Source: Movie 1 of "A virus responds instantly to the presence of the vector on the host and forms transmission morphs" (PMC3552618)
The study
The authors study how Cauliflower mosaic virus (CaMV), which aphids carry from plant to plant, is picked up from infected leaf cells. They look at transmission bodies, virus-made inclusions in the cytoplasm of infected cells, and at the plant's tubulin, under various stresses and aphid feeding.

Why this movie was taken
A pulled glass microelectrode on a micromanipulator stands in for an aphid's needle-like mouthparts. It touches the epidermis of a CaMV-infected Arabidopsis leaf expressing GFP-tagged alpha-tubulin (GFP-TUA6). Green is GFP-tubulin; orange/red is chloroplast fluorescence; the microelectrode tip appears yellow. Single-panel time-lapse confocal macroscopy, optical section about 20 µm thick, set for speed at the expense of image quality. The printed clock runs from 0 to 62.50 s over 111 frames (about 0.57 s apart if evenly spaced); the moment of contact is not stated for the movie. Scale bar 10 µm. A red outline is drawn on the frames; in the matching figure a red circle marks the impact zone, and it probably means the same here.

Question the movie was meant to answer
Does the distribution of GFP-tubulin in infected epidermal cells change after a touch, and if so how soon and where?

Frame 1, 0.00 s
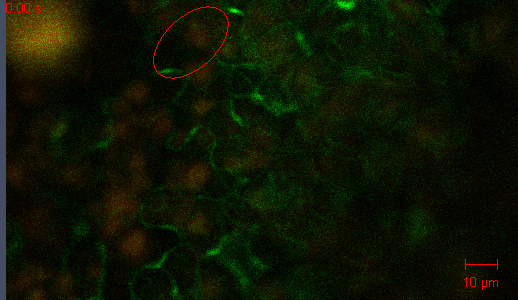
The tissue is the epidermis of a CaMV-infected Arabidopsis leaf. In its cells a large vacuole normally presses the cytoplasm into a thin layer against the wall, where cortical microtubules assemble from alpha/beta-tubulin dimers and exchange with a soluble pool. GFP-TUA6 reports both forms. CaMV also builds transmission bodies in this cytoplasm. From other work, these inclusions hold the viral protein P2, which links virus particles to the aphid's mouthparts and can bind microtubules. They carry no label of their own here, so one would stand out only if it gathered tubulin.

The glass tip imitates a probing aphid, testing whether mechanical contact alone redistributes tubulin, and whether it does so only in touched cells.

The cells appear to be at rest. GFP-tubulin follows curved cell margins in thin, uneven lines, with brighter stretches probably where the peripheral cytoplasm is seen edge-on or is thicker. Single microtubules cannot be resolved in this thick, fast section. A few hazy patches could be cytoplasm, nuclei or inclusions, but no compact, strongly labelled body is evident within the presumed impact zone. Chloroplast autofluorescence marks plastids among and probably beneath these cells. The electrode is a blurred glow outside that zone, so contact there has probably not begun.

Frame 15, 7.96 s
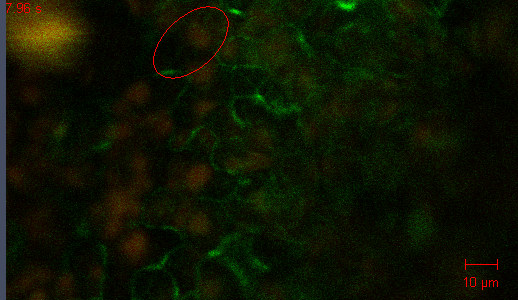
The epidermal cells hold their resting tubulin distribution through these first 8 seconds. GFP-tubulin still follows the same curved margins, including the short bright stretch at the edge of the presumed impact zone, and no compact tubulin-rich body appears there or in neighbouring cells. Slight changes in how clearly some margins show fit small shifts in focus better than tubulin moving between compartments.

This steadiness does not mean the microtubules are static. In other Arabidopsis cells, their growing ends advance by several micrometres per minute, so turnover over 8 seconds would be too small to resolve here. It does show that repeated laser scanning alone has not made tubulin gather visibly. The electrode's glow flickers and shifts a little but remains outside the zone, so this interval probably still serves as the baseline before contact, although the movie does not mark the touch.

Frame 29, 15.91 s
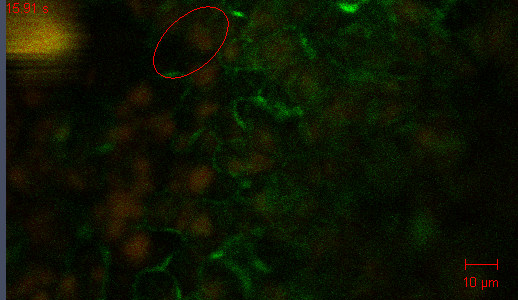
The epidermal cells still keep their resting tubulin distribution at nearly 16 seconds. GFP-tubulin stays in the same margins, and neither the presumed impact zone nor the surrounding cells gain a compact labelled body. If the transmission bodies were already drawing in tubulin, a focus should be growing brighter at a fixed place in the cytoplasm, and none is.

The whole tissue is creeping slowly. Margins and plastids have moved together by about 1.4 µm since the start, in one direction and without returning. Such shared displacement means the leaf is being carried passively, not that tubulin is moving within the cells. The short labelled stretch at the zone's edge has dimmed by about a third since the start, which fits its margin slipping out of the section better than tubulin loss, because the field as a whole hardly dims.

The electrode's glow is cut into sharp bands at about 10.2 to 10.8 s and again now, as expected if the tip moves during the scan. No jump of the tissue accompanies this, so there is no sign yet of mechanical coupling to the leaf.

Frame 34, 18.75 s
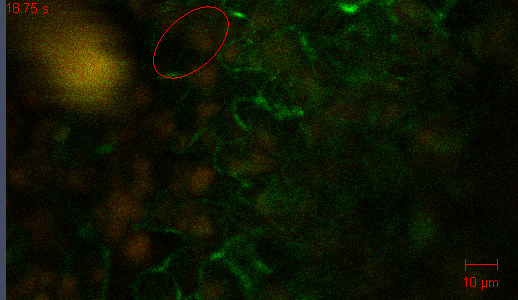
The epidermal cells have not visibly redistributed their tubulin by 18.75 s, although the mechanical stimulus is now approaching. The electrode's glow weakens and draws back slightly until 18.18 s, then within a single frame jumps about 20 µm toward the presumed impact zone. It stays broad and blurred and stops short of the zone, so the tip is probably still above the imaged cell layer, and this is better read as an approach than as contact.

GFP-tubulin keeps to its existing cell margins, and no compact body forms in the zone or under the glow. Some margins look a little crisper, and a few plastids beside the electrode look fainter. Slight leaf movement through focus could explain both, and shading by the glass could also dim the plastids. If the tip had already pressed on the leaf, this frame would be too early to exclude a response, because tubulin would have had less than 0.6 s to gather.

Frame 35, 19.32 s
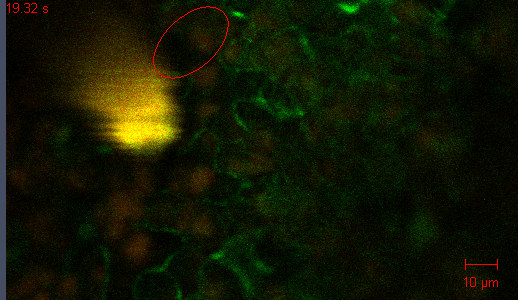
The epidermal cells show no tubulin response at 19.32 s, even though the electrode is now descending toward them. Its glow brightens, becomes more compact and travels some 25 µm within one frame, so the tip is probably nearing the imaged cell layer. The brightest part lies beside the presumed impact zone, and only its hazy fringe reaches the zone's edge. Stepped bands show that the tip is still moving during the scan.

The neighbouring cells are not visibly indented or pushed aside: their curved margins and the plastids beyond the glow keep their positions. Pressing on the wall would normally strain the wall and plasma membrane and displace the cytoplasm beneath, so firm contact is unlikely yet, though a light touch cannot be excluded. GFP-tubulin remains in its existing margins, with no new compact body. The short stretch at the zone's edge is harder to see, but the electrode's signal overlaps both channels there, so this is not evidence that tubulin has left it.

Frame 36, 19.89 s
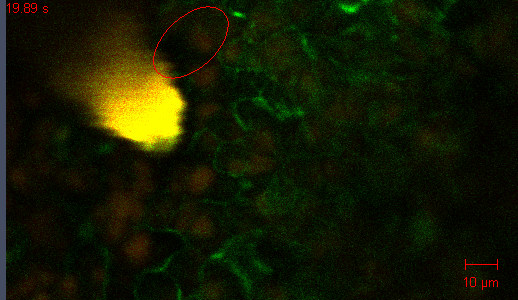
The epidermal cells still show no tubulin response at 19.89 s, although the electrode tip has probably now entered the imaged layer. Its glow is sharp-edged, saturated and free of bands, so the tip has come into focus and nearly stopped. A section 20 µm thick can include space above the leaf, so touch is possible but not shown: nearby margins and plastids are not displaced, and any dent directly beneath the glass would be hidden.

GFP-tubulin keeps to the same margins, except that the short stretch at the edge of the presumed impact zone is now covered by the electrode's glow and cannot be judged. The greenish fringe along the tip's lower edge was already there while the tip was moving, so it is more likely electrode glow than gathering tubulin.

In other plant cells, touch can raise cytosolic calcium within seconds, but visible tubulin redistribution takes longer: in needle-touched Arabidopsis cotyledon epidermis the first change in GFP-tubulin came after about 3 minutes (PMC2435237). A response to a touch this recent may therefore simply not show yet.

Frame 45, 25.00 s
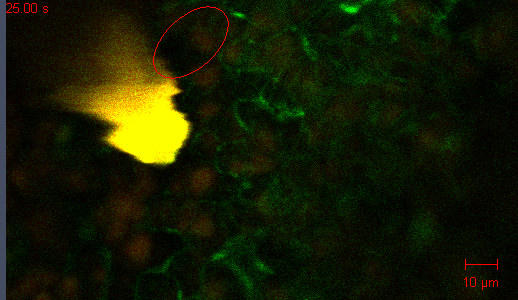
The epidermal cells still hold their resting tubulin distribution at 25.00 s. If the electrode first touched the leaf at about 19.9 s, around 5 seconds have passed without a detectable gathering. GFP-tubulin keeps to the same margins beside the electrode and in more distant cells, and no compact labelled body appears in the visible part of the presumed impact zone. A response under the glass would be hidden.

The tip stays almost still, apart from slight jitter, until at least 23.87 s. By 25.00 s its edge has advanced about 4 µm, and the outline is broken by a step, so it is moving during this scan. Its stronger saturation suggests that it is going deeper, perhaps beginning to press. Yet adjacent margins and plastids are not displaced, so indentation of the wall remains unproven.

The greenish fringe at the tip's lower edge vanishes as the tip moves, which supports electrode glow rather than gathered tubulin.

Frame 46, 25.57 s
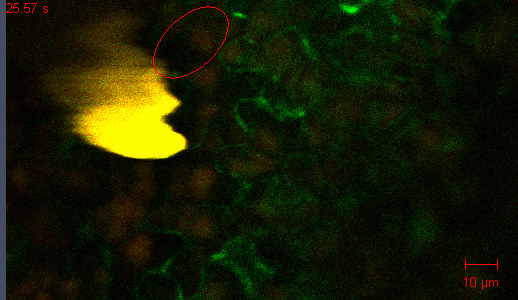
The epidermal cells still hold their resting tubulin distribution at 25.57 s, while the electrode keeps moving beside them. Its bright region is now split into two lobes with a notch between. Movement during the scan would explain this, because different lines catch the glass at different positions, so it need not be a change in the leaf.

Nearby plastids stay in place, so the cells are not being visibly dragged. A few margins look slightly crisper or differently curved, including the one nearest the electrode and those lower in the field. A small focus change, perhaps from light pressure on the leaf, would explain this better than microtubules rebuilding within 0.6 s.

Faint GFP-tubulin shows at the zone's edge where the glow has receded. It was probably unmasked rather than newly gathered, and it is too weak to call a transmission body filling with tubulin. A hazy labelled patch on the electrode's other side has faded, which shading or the focus change could explain.

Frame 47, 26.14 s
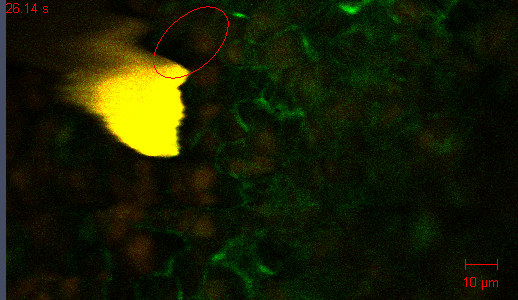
The epidermal cells still show no tubulin gathering at 26.14 s, but the electrode has now reached the presumed impact zone. Its saturated signal crosses the zone's lower edge for the first time, and its ragged leading edge shows that the glass is still moving or vibrating during the scan. This is the best candidate so far for a touch inside the zone, though contact is not proven: plastids and margins just beyond the tip stay in place, so the walls are not visibly pushed aside.

The rest of the zone contains no compact labelled body. The faint GFP-tubulin noted at its edge is now under the glow and cannot be followed. The hazy patch on the electrode's other side is visible again, so its earlier fading was probably shading or focus rather than tubulin loss. A short streak beside the tip and some lower margins look clearer, most simply because of slight refocusing. If contact has just begun here, any transmission body response would have had under 0.6 s to develop.

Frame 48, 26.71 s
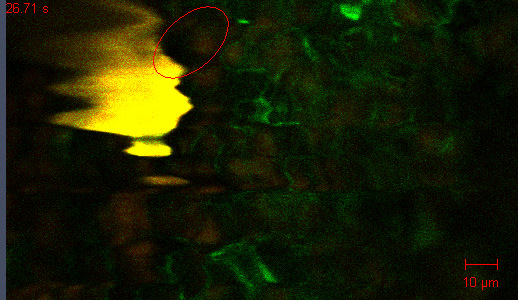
The epidermal cells now appear to be mechanically disturbed, making this stronger evidence of contact than the previous frame, but their tubulin has not visibly gathered. The electrode's signal is broken into separate bands, so the glass moved sharply during the scan. For the first time, nearby tissue is clearly distorted too: plastids below the tip are smeared or lost from view, the branched margin to its side is cut and offset, and margins lower in the field change shape.

Pressure from the tip probably jolts the cells and tilts them through focus, though shaking of the whole setup could do the same. Diffuse patches farthest from the tip hold their places, which favours a local push but is weak evidence.

The enlarged bright patch at the upper margin, well outside the presumed impact zone, is more likely refocused GFP-tubulin than new accumulation within 0.6 s. No compact labelled body appears in the visible part of the zone, so any transmission body response has yet to show.

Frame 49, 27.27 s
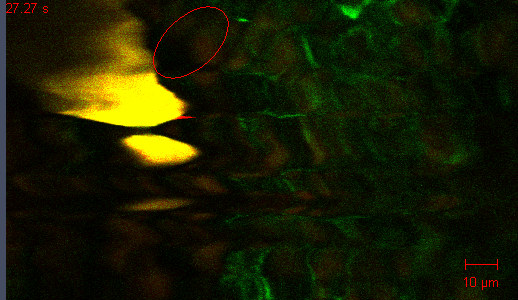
The epidermal cells are still being shaken or deformed at 27.27 s, more widely than before, and their tubulin has not visibly gathered. Margins and plastids in the middle of the field are bent into waves, and the branched margin beside the tip has lost most of its upper arm. GFP-tubulin low in the field lies in differently shaped strands. Microtubules could not rebuild this way in 0.6 s, so walls and cytoplasm are probably being carried and tilted together while the scan passes over them. The electrode is again split into separate lobes, so it is also moving.

A diffuse patch far from the tip has now shifted by several micrometres, which weakens the earlier case for a purely local push. The whole leaf or setup may be moving, though a touch could cause that too.

The glass has drawn back from the presumed impact zone. The uncovered edge holds no compact tubulin-rich body, so the possible contact about a second ago has left no detectable response there.

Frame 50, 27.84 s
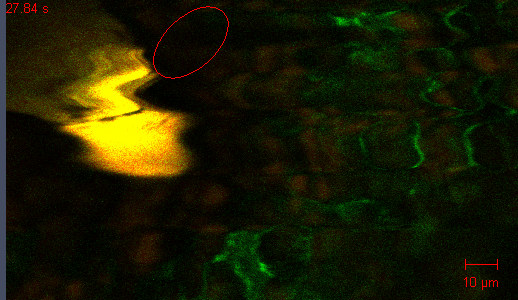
The epidermis is probably being pushed and tilted through focus, with still no sign of tubulin gathering. Plastids and margins near the tip fade, and the branched margin beside it is no longer recognisable. On the far side, previously indistinct cell margins become crisp with GFP-tubulin. Microtubules could not assemble along whole margins within 0.6 s, so different parts of these cells have most likely entered the section. Loss near the glass with sharpening farther away would fit a dent or tilt under the electrode, which modestly strengthens the case for contact, though movement of the whole leaf remains possible.

The zigzag glass shows that vibration continues. Some far margins bend together, so part of their waviness is probably motion rather than cell shape.

The labelled patches at the upper margin and low in the field reappear close to their former places but reshaped, more like refocusing than new accumulation. The presumed impact zone has gone dark, losing even its faint plastid signal, so a missing tubulin-rich body there is no longer informative.

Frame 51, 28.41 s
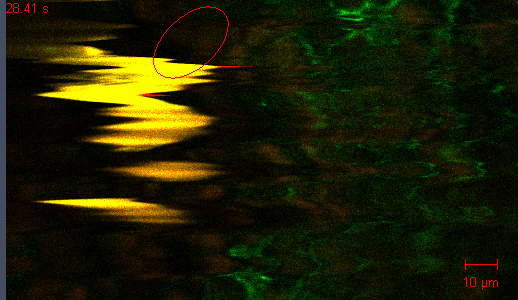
The epidermal cells are being shaken harder than at any earlier moment, and their tubulin still shows no gathering. The electrode is cut into many separate bands whose edges differ by roughly 20 µm or more, while the surviving margins are broken into zigzags of only several micrometres. The glass is therefore probably swinging relative to the leaf, which fits repeated knocking or sliding against the surface better than a rigid shake of the whole setup. Its bands now cross the lower part of the presumed impact zone, making touch there likely but still not proven.

The far margins that sharpened at 27.84 s have already become faint and fragmented. Such rapid reversal supports refocusing rather than microtubule assembly or disassembly. GFP-tubulin at the upper margin and low in the field is torn into strands near its former positions, again as motion would produce. The uncovered zone holds no compact labelled body, but with this distortion a weak transmission body response could be missed.

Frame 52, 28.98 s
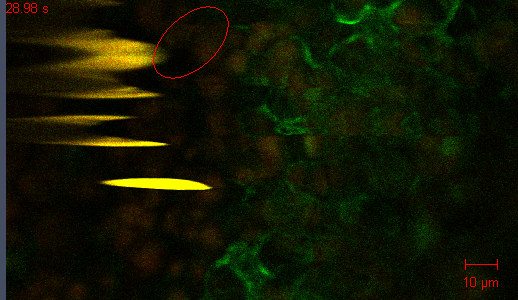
The epidermal cells are springing back towards their earlier shape and focal position, though unequally, and their tubulin still has not visibly gathered. Rounded plastids reappear around the electrode, the strands of GFP-tubulin at the upper margin and low in the field rejoin into branched outlines, and diffuse patches far from the tip return to within about 1 µm of where they lay before the disturbance. Plastids on the electrode's side, however, remain about 4 µm away from their earlier places. Recovery within 0.6 s fits turgid cells relaxing elastically as a load eases; microtubule regrowth would be too slow. The uneven return suggests that the tissue nearest the glass is still being pushed or pulled, which strengthens the case for contact.

The glass still sweeps widely during the scan, but the margins crossed by the same scan lines are much less jagged than before. It has mostly withdrawn from the presumed impact zone, reaching only its near edge.

The uncovered zone regains some faint plastid signal but holds no compact tubulin-rich body. The brighter strands in mid-field, outside the zone, end abruptly at a scan step, so motion and refocusing explain them better than new tubulin accumulation.

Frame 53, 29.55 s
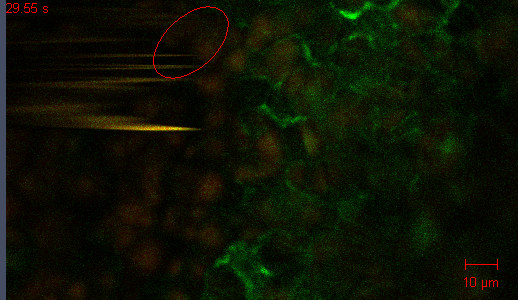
The epidermal cells have largely come to rest, with still no tubulin gathering about 3.4 s after the likely touch at the presumed impact zone, but they have not all returned. Cells far from the electrode lie within about 1 µm of their places before the disturbance, the low branched outline is about 2 µm off, and plastids nearest the electrode remain 3 to 3.5 µm displaced. This gradient fits a local push that still holds or has not fully relaxed, and is the best sign yet that the glass engaged the leaf rather than the whole setup being shaken. No collapse of the cells is visible.

In mid-field, the frayed strands of GFP-tubulin have become one continuous angled margin in nearly the same place, confirming that motion had torn its image.

The electrode is reduced to thin, dim streaks, probably because it is lifting out of focus while still vibrating. Some streaks cross the lower zone, but this overlap need not mean contact.

At the upper margin, one short stretch is brighter while adjoining arms have faded or shifted; residual motion or refocusing is the simplest reason, and the site lies well outside the zone. The zone itself shows faint plastid signal but no compact tubulin-rich body.

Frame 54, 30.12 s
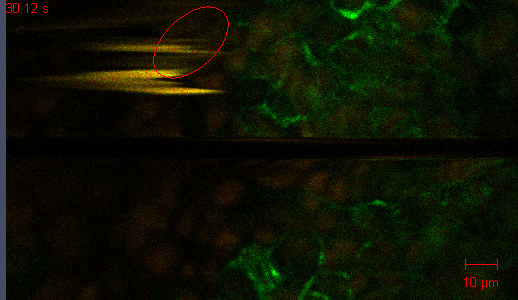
The epidermal cells are hit by a second, very abrupt mechanical jolt partway through this scan, and their tubulin still shows no gathering. In the half recorded first, plastids and GFP-tubulin margins stay close to where they were at 29.55 s. All cells then drop out of view across the full field, for probably only a few hundredths of a second judging by the number of scan lines lost.

When the tissue returns, plastids, the low branched outline and a distant diffuse patch have all moved the same way by roughly 4 to 5 µm, and other margins come into focus. Cells near and far were evidently carried together and refocused. The leaf or setup probably jerked; a push from the electrode could have caused it, but this is not a purely local dent.

Before the jolt, the glass brightens again and crosses the lower presumed impact zone, so renewed touch is possible. The arms beside the upper bright stretch are clearer, supporting refocusing there. No compact tubulin-rich body shows in the uncovered zone.

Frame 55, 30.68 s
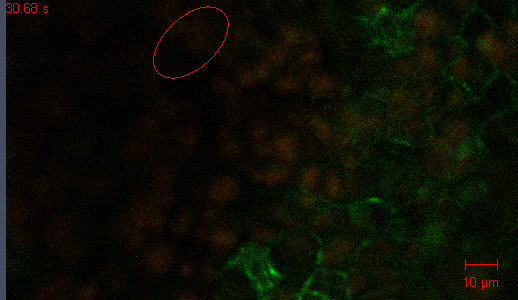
The epidermal cells have settled into a new position after the jolt, with still no tubulin gathering about 4.5 s after the likely touch. The low branched outline, nearby plastids and mid-field bright streak hold the places they took late in the last scan, and no margin is torn, so the tissue has stopped moving. Added to the earlier push, the total displacement since contact is about 7 µm on the electrode's side and about 4 µm far from it. The electrode has vanished from the section; it was probably withdrawn, and its release from the leaf is now another candidate cause of the jolt.

GFP-tubulin looks rearranged only in the half scanned before the jolt: a fine mesh replaces the bright stretch at the upper margin, thin far margins sharpen, and the mid-field angled margin disappears among clearer plastids. A shifted focal plane explains these together better than microtubule rebuilding. The mesh lies roughly 40 µm outside the presumed impact zone.

The drawn outline does not follow the leaf, so it now covers somewhat different cytoplasm from the part it enclosed at the touch. That region, now unobstructed, shows faint plastid signal and no compact tubulin-rich body, but the section there is out of focus and a weak response could be missed.

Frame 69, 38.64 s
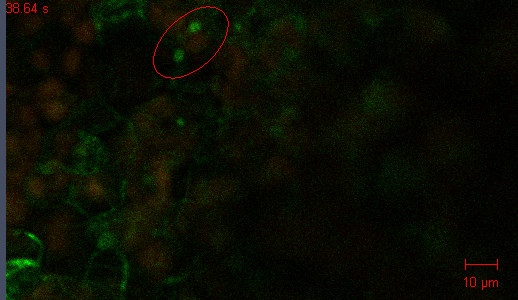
The first compact tubulin-rich bodies now stand inside the presumed impact zone: two round GFP-tubulin foci, each about 3 µm across and 10 µm apart, probably transmission bodies filling with tubulin. In other work these inclusions merge into a single large body (PMC5670102), so if both are transmission bodies they may lie in two cells. From about 33 to 34 s the section moves through the tissue: the right-hand cells fade while margins and plastids nearer the zone sharpen. The upper body is faintly visible at 34.09 s, the lower one barely, and both are plain at 34.66 s, so refocusing at least partly explains their sudden appearance.

Over the next 4 s both gain roughly 70% in signal at fixed positions, while the plastid beside them and a small focus just outside the zone do not brighten and strong margins elsewhere level off within about a second. That favours real recruitment, perhaps of soluble dimers because no strands visibly converge on them, but a small focus about 14 µm from the zone gains nearly half, so slight focus drift remains possible. If contact was at about 26.1 s, the bodies were present within 8 s. In needle-touched Arabidopsis cotyledon cells not described as infected, GFP-tubulin gathered as a diffuse cloud only after about 3 minutes (PMC2435237), so such a fast, compact response would point to the virus.

This plane was not imaged just before the touch, and the leaf has slid some 6 to 9 µm under the outline, so bodies that already held tubulin cannot be excluded.

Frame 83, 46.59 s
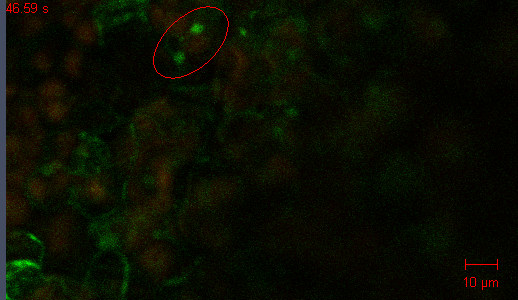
The two tubulin-rich bodies in the presumed impact zone persist about 20 s after the likely touch, so this is a sustained state rather than a brief flash. The upper one brightens by about a fifth. The lower one gains about as much until 44 to 45 s and then slips back close to its value at 38.64 s. GFP-tubulin recruitment has therefore slowed, and the lower body may already have passed its peak. Both shift by under 1 µm together with the plastid between them, as passive drift would produce, and no labelled strands visibly converge on them.

The smaller foci behave differently. The one about 14 µm outside the zone fades gradually from about 41 s and is no longer distinct, while thin margins nearby sharpen. Slow refocusing explains both most simply, though tubulin release is possible. The focus just beside the zone brightens by over a third and moves about 2 µm, further than its neighbours, perhaps carried by cytoplasmic streaming. Its gain means that tubulin signal is rising outside the outline as well as inside it.

Distant cells keep their GFP-tubulin in margins, so the lasting strong foci are local, but the drift in focus still prevents a firm measure of accumulation.

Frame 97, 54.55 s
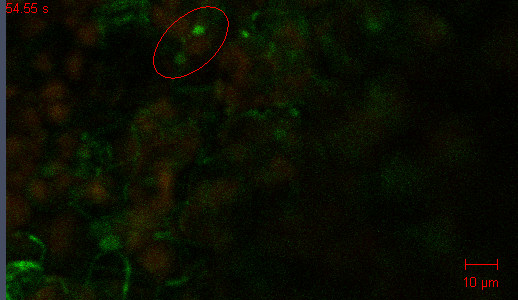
The epidermal cells still hold a compact tubulin-rich body in the presumed impact zone about 28 s after the likely touch, but the two main bodies no longer behave alike. The upper one stays round and bright, whereas the lower one has lost GFP-tubulin signal gradually, most clearly from about 49 s, to about half its peak. In the model from other work, tubulin enters transmission bodies first and the bodies then dissociate, sending P2 onto microtubules (PMC6599202). If these are transmission bodies, the lower one could be entering that later step, though P2 is not labelled here and no new tubulin network appears around it.

Slow refocusing is at least as likely. Over the same seconds, a fine labelled mesh in a cell far from the zone breaks into faint fragments, while margins nearer the zone sharpen and a short curved strand appears just outside it. Both bodies, the smaller focus beside the zone and nearby plastids drift together by up to about 1 µm, so the tissue is still creeping. The small focus shows no clear independent transport here, unlike its earlier movement, but it keeps brightening and now outshines the lower body. Signal is therefore rising at one spot outside the outline while it falls at one inside. Distant cells gain no comparably bright compact body.

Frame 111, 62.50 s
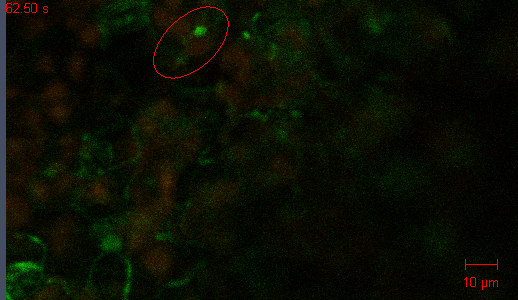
The upper tubulin-rich body in the presumed impact zone stays compact to the end of the movie, about 36 s after the likely touch, and is as bright as at any time, while the lower one keeps fading to about a third of its peak and is now only a faint smudge. If both are transmission bodies, one is retaining its GFP-tubulin while the other, about 10 µm away, probably releases it or dissociates. No labelled strand joins them, so nothing suggests tubulin passing from one to the other.

Slow refocusing still competes with release. The curved margin low in the field becomes more complete and the patch above it more compact, while the bodies, plastids and margins creep together by about 0.5 µm. The small focus just outside the zone holds its raised brightness, and two short labelled patches beside it have also become more distinct, so the signal is not confined to the outline.

Distant cells keep their GFP-tubulin mainly in margins and patches. In needle-touched Arabidopsis cotyledon cells from other work, the touch-induced GFP-tubulin cloud disperses when the needle is lifted (PMC2435237); the upper body here outlasts the electrode by some 32 s. The movie therefore supports a local gathering within about 8 s of the likely touch, but because focus and leaf position both jumped beforehand, it cannot alone prove that these bodies were empty before contact.

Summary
In infected epidermal cells, tubulin is shared between cortical microtubules and soluble dimers. Virus-made transmission bodies lie in the same cytoplasm and can be seen here only if they gather GFP-tubulin. Until about 26 s, GFP-tubulin stayed in cell margins and patches, with no compact body in the presumed impact zone, while the leaf crept slowly. The electrode came into focus at about 19.9 s and reached the zone at about 26.1 s, the likely touch. The tissue was then shaken; by 29.55 s distant cells had returned to within about 1 µm, but plastids near the electrode stayed 3 to 3.5 µm displaced, which fits a local push. A second jolt at 30.1 s moved everything another 4 to 5 µm as the electrode left the section. Around 33 to 34 s the focus shifted. From 34.09 s, and plainly by 34.66 s, two round bodies about 3 µm across stood in the zone, gaining roughly 70% in signal by 38.64 s. The upper one stayed bright to 62.50 s; the lower faded to about a third of its peak. They are probably transmission bodies that recruited tubulin, but neither their identity nor their filling is proven.

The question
Partly. GFP-tubulin distribution does differ after the touch: compact bodies are absent from the zone at 0.00 and 19.89 s, visible from 34.09 s, clear at 38.64 s, and one remains at 62.50 s. If contact was at about 26.1 s, they appeared within about 8 s. The strongest are in the presumed impact zone, with smaller foci just outside, one of which also brightens; distant cells keep tubulin mainly in margins and patches. However, contact is inferred, the leaf slid some 6 to 9 µm beneath a fixed outline, so the before and after views do not show the same cytoplasm, and refocusing may have revealed pre-existing bodies. The best evidence for recruitment is the brightening between 34.66 and 38.64 s, when the neighbouring plastid and the small focus just outside did not brighten. In touched Arabidopsis cotyledons not described as infected, GFP-tubulin gathered only after about 3 minutes and as a diffuse cloud (PMC2435237), so a response this fast would be unlike that general touch reaction. Onset and cause remain unsettled.

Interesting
1. The two bodies, about 10 µm apart, diverge: the lower fades while the upper stays bright. In the model from other work, tubulin enters transmission bodies before they dissociate and P2 moves onto microtubules, and the change later reverses (PMC6599202). Since these inclusions usually merge into one large body (PMC5670102), the pair may be two cells at different steps. Confidence is low to moderate, because focus drifts. Fast z-stacks with P2 and membrane markers, followed by repeated touches, would test this.

2. No labelled strands visibly converge on the bodies as they brighten, so they may capture soluble dimers rather than transported microtubules. Confidence is low at this resolution. Photoconvertible tubulin, with microtubules stabilised or depolymerised before touch, would distinguish the sources.

3. Smaller foci appear just outside the zone, where one brightens by about two-thirds or more, and, briefly, about 14 µm away. CaMV activation is described as local (PMC6599202), so these could be touched cells the outline does not cover, since the electrode swept widely; a wound or calcium signal might instead spread, or these might be pre-existing bodies or patches of cytoplasm. Confidence is low. Combined calcium and membrane reporters, with touched healthy leaves and untouched infected leaves as controls, would show whether foci follow a spreading signal and depend on infection.

